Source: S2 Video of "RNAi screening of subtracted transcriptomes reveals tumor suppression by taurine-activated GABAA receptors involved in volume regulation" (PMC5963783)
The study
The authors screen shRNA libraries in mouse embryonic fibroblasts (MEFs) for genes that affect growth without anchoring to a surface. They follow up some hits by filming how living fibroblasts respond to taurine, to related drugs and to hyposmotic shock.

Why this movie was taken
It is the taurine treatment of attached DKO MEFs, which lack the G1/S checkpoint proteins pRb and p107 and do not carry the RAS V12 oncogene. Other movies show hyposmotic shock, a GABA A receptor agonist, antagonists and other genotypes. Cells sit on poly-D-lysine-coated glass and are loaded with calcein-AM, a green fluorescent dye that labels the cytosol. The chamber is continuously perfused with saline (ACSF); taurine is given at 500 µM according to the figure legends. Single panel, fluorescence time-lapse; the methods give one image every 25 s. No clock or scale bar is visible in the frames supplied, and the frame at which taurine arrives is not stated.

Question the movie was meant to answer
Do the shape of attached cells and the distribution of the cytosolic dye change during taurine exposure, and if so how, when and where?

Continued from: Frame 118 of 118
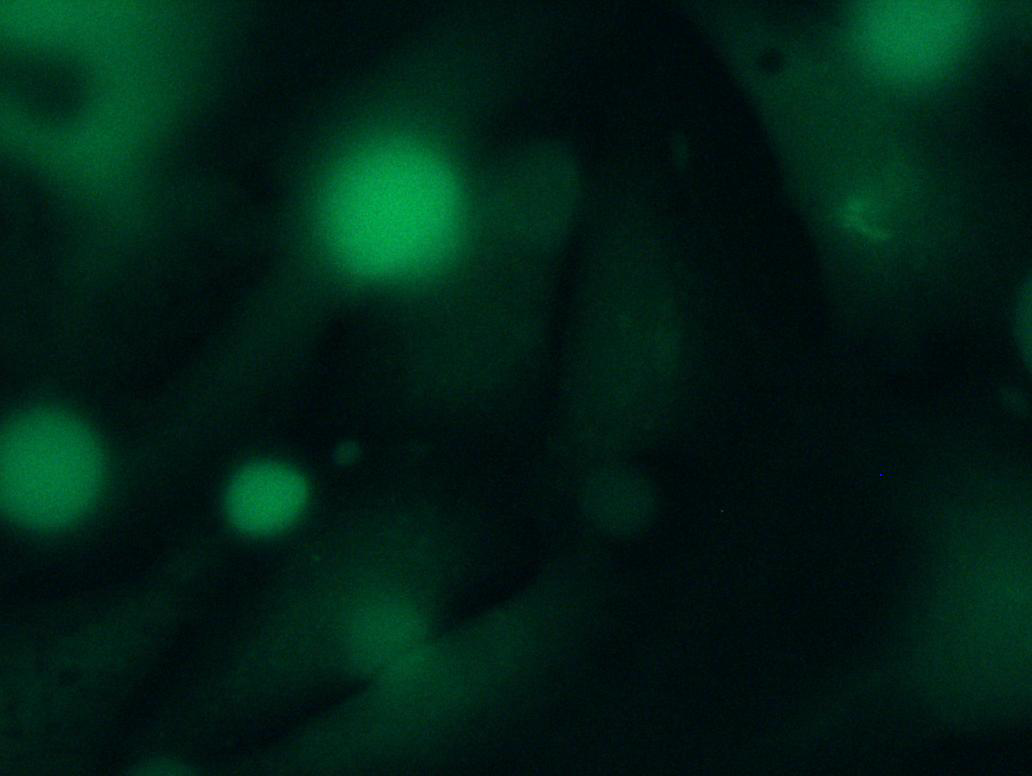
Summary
Attached fibroblasts hold their shape by balancing adhesion and cortical tension against internal pressure, which ion and osmolyte transport sets. For about 39 minutes these DKO cells kept that balance: bodies and gaps stayed nearly unchanged, fine flicker was mostly focus drift, and the bodies lost about a fifth to a quarter of their signal, largely in sudden shared steps at refocusing. No margin shrank. One stretch of the long spindle's flank brightened slightly from about 37 minutes, where a bleb later emerged.

At 39–40 minutes that calcein-filled bleb inflated as the whole spindle dimmed, while another entered at the field edge. By 43 minutes blebs had appeared on or beside several cells, some rounding up within 25 s. Probably membrane peeled from weakened cortex and pressure drove cytosol in. Most grew without retracting; one small sphere vanished by 44 minutes. From about 41 minutes dye also left the field, 4–6% per 25 s at most, including from cells with no bleb in view. By 49 minutes growth had slowed and less than half the pre-bleb signal remained, though the cells largely kept their footprint. Bleaching had been far slower, so leakage or efflux from the cells is the likelier cause, in addition to export into blebs.

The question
Shape and dye distribution clearly change: bodies and outlines are stable in frames 1–92, the first blebs arise at 95–97, spread at 103–104, enlarge at 107–111, and stand large and persistent above dim bodies at 118. Blebs arise at cell margins and along gaps between neighbours, without whole-cell rounding or obvious detachment.

This movie alone does not show that taurine is the cause. The study's other movies strengthen the link: attached DKO cells given taurine with gabazine or L655703, and attached RAS V12 cells given taurine, show no blebs over a similar number of frames and keep about four fifths of their signal. Muscimol and hyposmotic shock produce similar lasting spheres followed by deep dye loss. A GABA A receptor-dependent, swelling-like response is therefore the best reading, and similar runs without blebs weaken light damage as the sole cause. In neurons, taurine can open glycine and extrasynaptic GABA A receptors (PMC3863572). Each condition is one field, exposures may differ, and cell height was not measured, so contraction-driven blebbing remains possible.

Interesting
1. Two growing blebs dim no more than enlargement would dilute them, while bodies lose a quarter or more of their dye (frames 111–118); the upper wedge's tip bleb instead fades without growing. Some bleb necks may have narrowed or sealed, trapping dye while bodies leak. Low to moderate confidence, since blebs lie at other heights. Test by confocal stacks, bleaching calcein in a bleb to see whether the body refills it, and propidium iodide for membrane failure.

2. Onset is late but clustered: about 39 quiet minutes, then blebs on many cells within roughly four. In the muscimol movie blebs begin at nearly the same frame (about 93–95, against 96 here), so the drugs may simply arrive late on a shared schedule, which would make the cells' true latency much shorter. Moderate confidence in the timing, low in its cause. Test by marking arrival with a perfused dye and varying delivery time, dose and illumination, with blockers of taurine uptake or volume-regulated anion channels.

3. Curved bright structures in the large cell past the beaded process outlast its cytosolic signal (frames 103–118). Dye in an organelle may survive cytosolic loss, suggesting selective plasma membrane leakage. Low confidence; autofluorescence or a membrane fold is possible. Test with mitochondrial and lysosomal markers, and unloaded cells.

